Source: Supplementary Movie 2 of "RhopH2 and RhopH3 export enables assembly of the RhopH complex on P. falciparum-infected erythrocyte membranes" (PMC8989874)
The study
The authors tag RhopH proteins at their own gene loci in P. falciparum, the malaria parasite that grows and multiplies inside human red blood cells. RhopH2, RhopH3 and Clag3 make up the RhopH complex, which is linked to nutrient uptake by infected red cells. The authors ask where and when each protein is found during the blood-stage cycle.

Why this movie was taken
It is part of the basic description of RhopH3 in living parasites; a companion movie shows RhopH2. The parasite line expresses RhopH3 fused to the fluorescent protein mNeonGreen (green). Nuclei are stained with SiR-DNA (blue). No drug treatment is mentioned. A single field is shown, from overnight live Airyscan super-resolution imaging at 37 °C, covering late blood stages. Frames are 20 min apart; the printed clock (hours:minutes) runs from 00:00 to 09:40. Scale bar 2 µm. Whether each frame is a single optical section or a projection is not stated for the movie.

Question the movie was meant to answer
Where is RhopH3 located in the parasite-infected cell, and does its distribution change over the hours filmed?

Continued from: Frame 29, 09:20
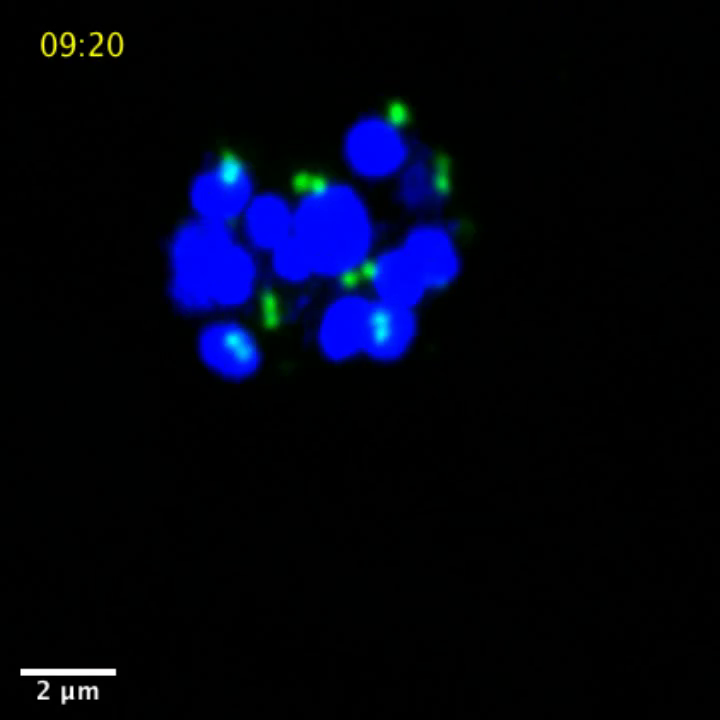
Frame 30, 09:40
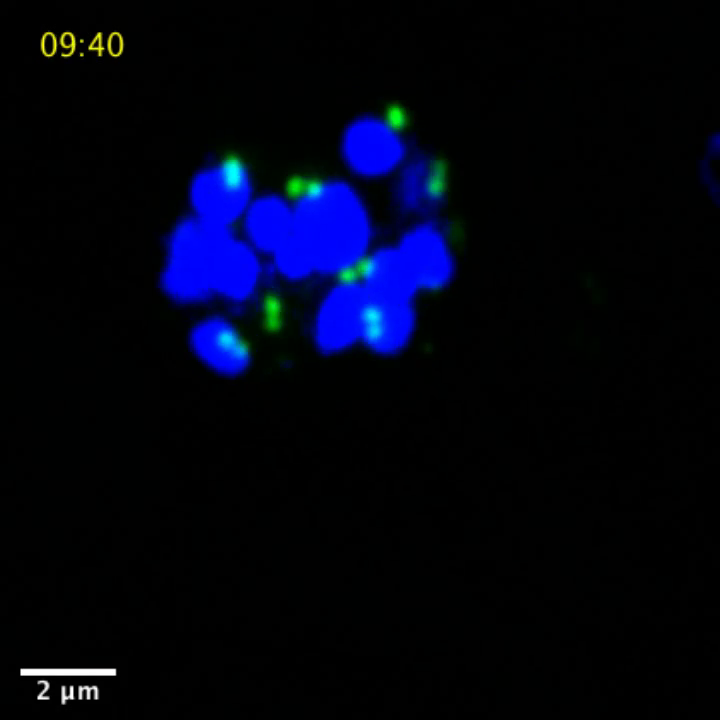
The daughters end the movie still clustered, 160 minutes after the apparent membrane loss, and are nearly still. Most shift by 0.2 µm or less, and the flank that swivelled at 09:20 hardly turns further. Only small local adjustments remain: two lower nuclei move up against their neighbours, closing the gap between them, and the lowest merozoite on the opposite flank slides slightly outward while one end of its RhopH3 doublet reaches the nuclear edge, which fits slight tilting. This settling suits daughters held by adhesion or residual material and makes delayed normal egress less likely, but RhopH3 and SiR-DNA cannot show whether they are alive.

All eight RhopH3 stores persist, most still compact or paired, and no rim returns. Across the movie, RhopH3 therefore occupies two pools: rhoptry-like stores that persist but become smaller and dimmer, and a weaker pool around the daughters, probably in or on the vacuole, that lasted until 06:40, spilled into the host cell by 07:00 and was lost from it by 07:20. No movement of RhopH3 from the stores into the weaker pool is visible.

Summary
A late *P. falciparum* schizont packages RhopH3 for the next invasion while arranging its daughter merozoites. At 00:00, intense RhopH3 foci, many doublets, fit developing rhoptries, and a weaker pool outlines the parasite's periphery and blebs. The parasite becomes lobed by 00:40. By 03:20 about nine nuclei form a rosette around a DNA-free core, most with RhopH3 on the outward side, as expected for segmentation with apical rhoptries. Fainter RhopH3 follows the bulges and clefts between daughters. From 04:00 to 06:40 the daughters shift and tilt within the schizont, and SiR-DNA climbs most steeply between 04:40 and 05:20. At 07:00 about two thirds of the weak pool is lost and a faint RhopH3 haze fills an oval of about 8 by 6 µm, probably the host cell; by 07:20 the haze is gone. Vacuole opening followed by host leakage fits best. The rosette then distorts, tips and spreads, but the daughters never disperse by 09:40, which suggests stalled egress or lost viability. Compact RhopH3 stores persist, smaller and dimmer than at the start. They dimmed more than the weak pool did up to 06:40, so uniform bleaching alone does not explain it; depth changes, maturation or partial loss could contribute.

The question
The movie answers partly. RhopH3 lies mainly in compact, often paired stores at the apical side of developing merozoites, consistent with rhoptries, with a weaker pool around the parasite and between daughters (00:00, 03:20). Its distribution does change: the stores become an apical ring by 03:20, the weak pool dims only modestly until 06:40, spreads thinly through the host cell at 07:00 and is lost from it by 07:20, and by 09:40 some stores lie over or between nuclei as the merozoites tilt. The haze at 07:00 suggests that much of the weak pool was in or on the vacuole, not only on the host membrane. No movement from the stores into it, and no general discharge, is visible. Without rhoptry, vacuole or host membrane markers, neither compartment is proven. Display saturation, bleaching, depth changes and uncertain viability limit quantitative conclusions, and a single schizont cannot show delivery after invasion.

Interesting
First, the RhopH3 haze at 07:00 could catch the short state in which the vacuole has opened but the host membrane still holds protein. Confidence is moderate to high that RhopH3 filled the host cell, moderate on the vacuole as its source, since dying parasites could also leak. Image vacuole and host membrane reporters with a membrane-impermeant dye at one-minute intervals, with reduced-light controls.

Second, RhopH3 lines between daughters at 03:20 could mean that vacuole membrane, or protein in its lumen, enters the clefts during segmentation. Their loss together with the appearance of the haze favours lumenal or loosely bound protein. Confidence is moderate, since crowded apical signal could contribute. Test with a vacuole membrane marker, a merozoite surface marker and immuno-electron microscopy.

Third, the daughters stay clustered yet retain RhopH3 stores for 160 minutes after 07:00. Membrane failure may therefore not be enough to empty rhoptries, fitting other work that links discharge to invasion. In the companion RhopH2 movie a group of daughters also stays together for about five hours after its weak signal drops, so imaging conditions may hinder dispersal. Clustering is clear; the explanation is tentative because the daughters may be dead. Add viability and cytokinesis markers, offer fresh red cells, and compare with PKG- or protease-inhibited schizonts.

